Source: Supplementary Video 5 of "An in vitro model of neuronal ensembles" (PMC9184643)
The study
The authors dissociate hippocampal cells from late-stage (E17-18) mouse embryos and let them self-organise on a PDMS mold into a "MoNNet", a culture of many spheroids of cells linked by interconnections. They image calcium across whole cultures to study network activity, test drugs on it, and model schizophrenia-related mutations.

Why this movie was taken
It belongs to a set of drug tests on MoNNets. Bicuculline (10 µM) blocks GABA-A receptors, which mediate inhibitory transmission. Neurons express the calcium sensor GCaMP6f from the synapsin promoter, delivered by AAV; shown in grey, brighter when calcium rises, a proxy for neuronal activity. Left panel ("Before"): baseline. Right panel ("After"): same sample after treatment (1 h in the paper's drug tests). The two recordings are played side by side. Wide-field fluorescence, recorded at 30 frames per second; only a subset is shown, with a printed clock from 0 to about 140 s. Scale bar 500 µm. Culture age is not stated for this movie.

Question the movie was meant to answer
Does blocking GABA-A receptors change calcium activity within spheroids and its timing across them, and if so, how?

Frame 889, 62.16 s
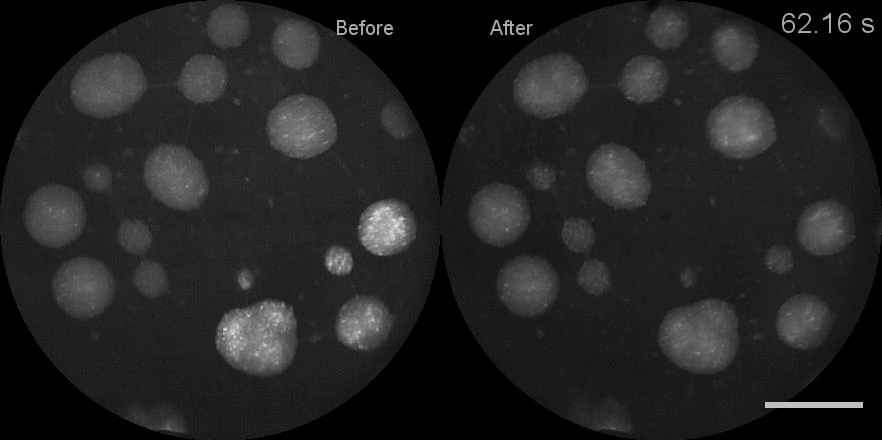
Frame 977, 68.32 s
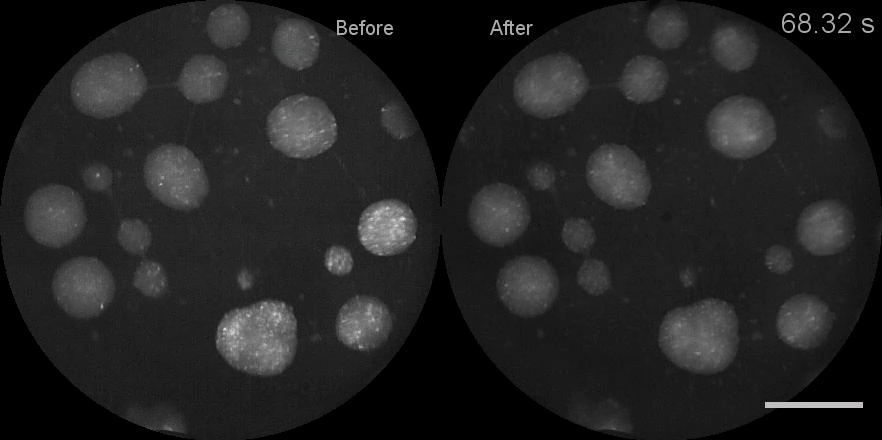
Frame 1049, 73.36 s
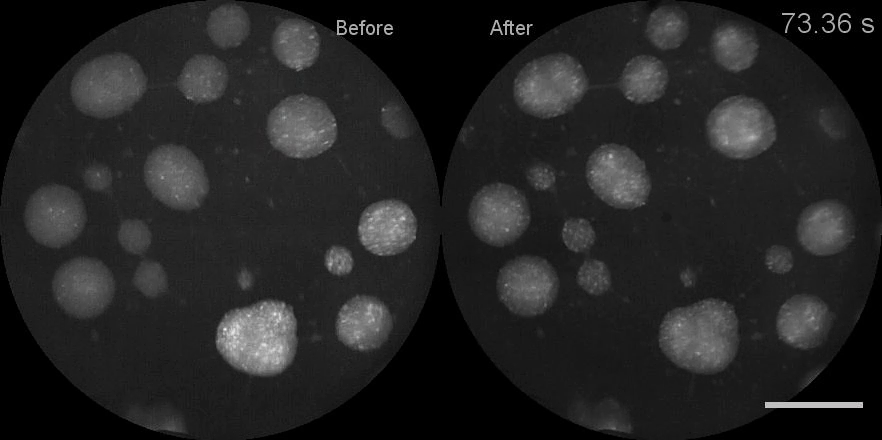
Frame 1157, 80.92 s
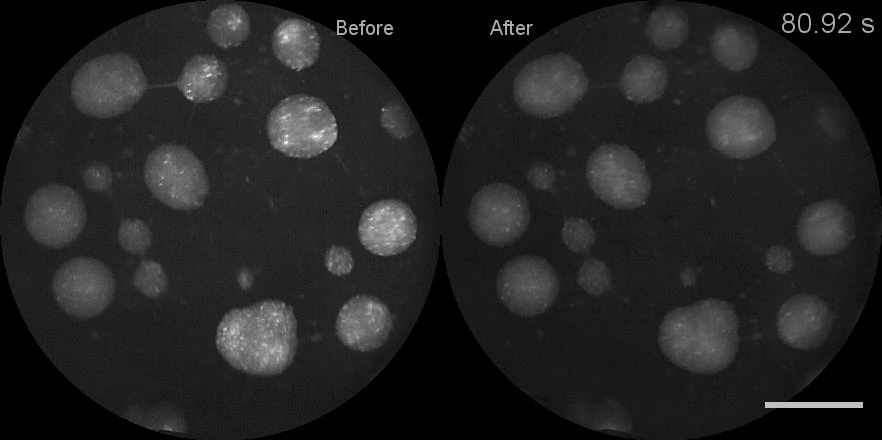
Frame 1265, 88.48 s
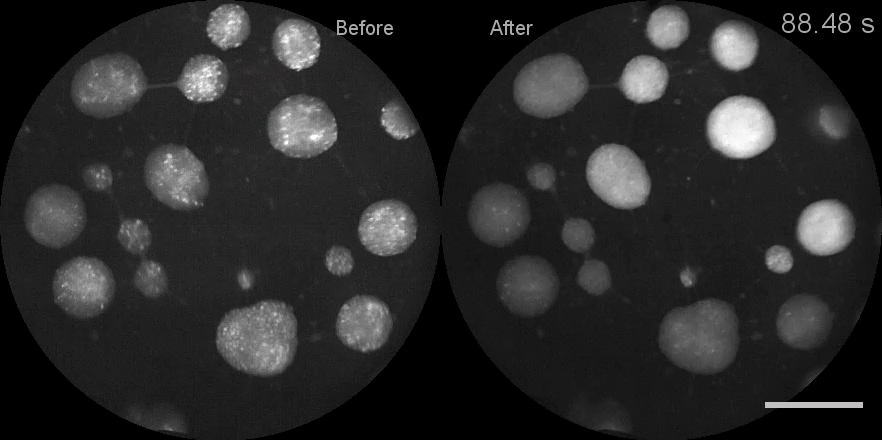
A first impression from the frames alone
Tiny spheroid becomes a consistent early riser partway through the recording, with a lead that lengthens. Seen: it is brighter than quiet neighbours in frames at 64.1, 75.9, 87.9, 93.2, 111.7, 117.6 and 134.7 s. The notes find no clear lead before 52 s, then a lead in all later full bursts, longest (1.3-1.5 s) before the last two. The large bottom spheroid beside it is often among the last recruited (88.5, 134.7 s). It also fires alone at baseline (28.8, 38.9, 138.6 s). After the bursts ending near 60.2 and 129.3 s it rises ~3.7-3.9 s later, which suggests a fixed short recovery while the rest of the network recovers more slowly. Inference: with few neurons and synapses it may escape depression sooner. Whether it triggers bursts or reports early sub-threshold network drive is open.

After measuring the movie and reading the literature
Tiny neuron clump brightens ever earlier before bursts
In one recording of one culture with inhibition blocked, a tiny clump of neurons brightened before the culture-wide bursts, from barely above noise in the first bursts to clearly before all 13 of the last 13, as did a few scattered cells; whether they cause the bursts is untested.

With inhibition blocked, this culture fires regular bursts that recruit nearly every spheroid. Between bursts the spheroids decay. The tiny spheroid above the big bottom one decays, turns, and climbs before they move. At six grey levels, against noise of about one, it leads in 0 of the first 8 bursts and 13 of the last 13. Its rise grows gradually from 1-4 levels to 14-19. The lead is usually about one second late in the recording; only the last two reach 1.7-2.0 s. Scatter, bleaching, saturation and label text do not produce it. The reader's observation stands.

What cannot be said comes first on meaning. There is no second bicuculline recording and no ablation, stimulation or cell typing, so cause and mechanism are untested. Two untreated panels with synchronous bursts showed no site rising before every burst, but they are few-burst, unmatched controls.

The tiny spheroid is not alone. Eight early sites were found: itself, four bodies between spheroids, and three at rims. Five grow, two have no clear trend, one fades; for sites picked from late bursts, growth is partly built in. Small size is not enough, since other small spheroids stay quiet. Ramps half as strong would have been seen in all seven large or small spheroids tested by injection; quarter-strength or deep ones might not.

The simplest account is that sparse, easily recruited cells resume firing before dense modules cross threshold. Burst duration predicts the next network delay once the time trend is removed (rho 0.82), the tiny spheroid's delay less so (0.46). Several results limit this. Without detrending the duration effect vanishes (0.18). The two delays still covary (0.69). The late divergence rests on two intervals. Trend-removed rise sizes do not covary between sites, which a shared drive would predict. The delay is not fixed: it fell from 3.9 to 2.8 s. I give this account about one half.

A trigger role keeps about a quarter. The small right spheroid is among the first recruited in 2 of the first 11 bursts but in all of the last 10, although its region includes ramping rim cells. Against it, the first eight bursts needed no large ramp, and the big neighbour was never among the first.

The paper text read and Fig. 2 do not report this; the images of Supplementary Figs 3, 5 and 6 remain unopened. Early sites, build-up and shifting initiation zones are known (PMC6554329, PMC13433133). What is left as new is a ramp growing burst by burst in one clump, in one recording.

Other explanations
1. T, alone or with small-right rim cells, is a strengthening trigger: about 25%. For: the small right spheroid is among the first ROIs in 2 of the first 11 bursts but 10 of the last 10, as the ramps grow (its ROI partly includes the ramping rim cells, so this is not independent); T and network latencies covary (rho 0.69). Against: the first 8 bursts occurred with no T ramp above 6 levels; lead varies 0-1.96 s; the large neighbour was among the first ROIs in 0 of 21 bursts. Needs ablation or timed stimulation; cannot be run here.
2. T is a self-paced oscillator reset by each burst: about 15%. For: active at baseline, latency 2.80-3.08 s in the last ten intervals, no burst-by-burst covariance of rise size with other sites. Against: latency drifts from 3.9 s; distant cells ramp too.
3. Equal early activity hidden inside large spheroids. Injected T ramps were detected in 7 of 7 spheroids at full and half size, mostly missed at quarter size; deep or weak ramps remain possible. Would undo 'only sparse sites', not T's growth.
4. Artefact: about 2%.
5. Cause of the growth: drug still washing in, illumination, or plasticity. Not separable from this file.

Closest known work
Nearest opened: PMC6554329 (passages): cortical cultures; bursts start at alternating initiation zones after about 150 ms build-up, and zones fall into transient depression. Same: a few early sites and a build-up. Differs: monolayer, no GABA block in the passages read, shorter build-up.
PMC13433133 (opened, passages): initiation zones compete and shift gradually within or across recordings. Same: drift. Differs: stimulated monolayers, where bursts start rather than how long a ramp leads.
PMC12839610 (opened, passages): hippocampal GABAergic minority responds before glutamatergic cells. Differs: evoked, and bicuculline largely abolishes the delay.
PMC10987725 (opened): bicuculline bursts with slow depolarisation between them; no early subset in passages read.
PMC10534818 (opened): isolated cells and tiny groups burst alone; no lead by size.
PMC5567348 (opened): burst leaders described as highly active cells.
PMC3704672 and PMC7062672 (abstracts only): burst leaders, pioneer neurons.
Left as new: a pre-burst ramp in one few-cell clump growing burst by burst over about 140 s under GABA-A block, in one recording.

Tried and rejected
Set aside: saturation, bleaching, neighbour scatter, label text, repeated frames; a sudden switch; fixed 3.7-3.9 s recovery; small size as sufficient cause; baseline coupling of T to any spheroid (correlations -0.23 to 0.19). Orphan T rises: 8 hits; from the traces, four (8.4, 14.6, 40.3, 67.2 s) are decay-window false hits and four precede the partial burst at 50 s or the two long-lead bursts. Against the reading: (247,178) has an extra peak near 35.5 s without a burst and no rise before the 38 s burst; (193,20)'s lead shrinks from 0.84 to 0.56 s; (330,254) shows no lead in 4 of 11 late bursts by the 25% measure. Corrected from my first version: burst 1 'without lead' depends on threshold (0 s at 3%, 0.84 s at 2 levels); not all early sites lie outside spheroids, since three are at rims; 'large neighbour recruited late' is replaced by 'never among the first'.

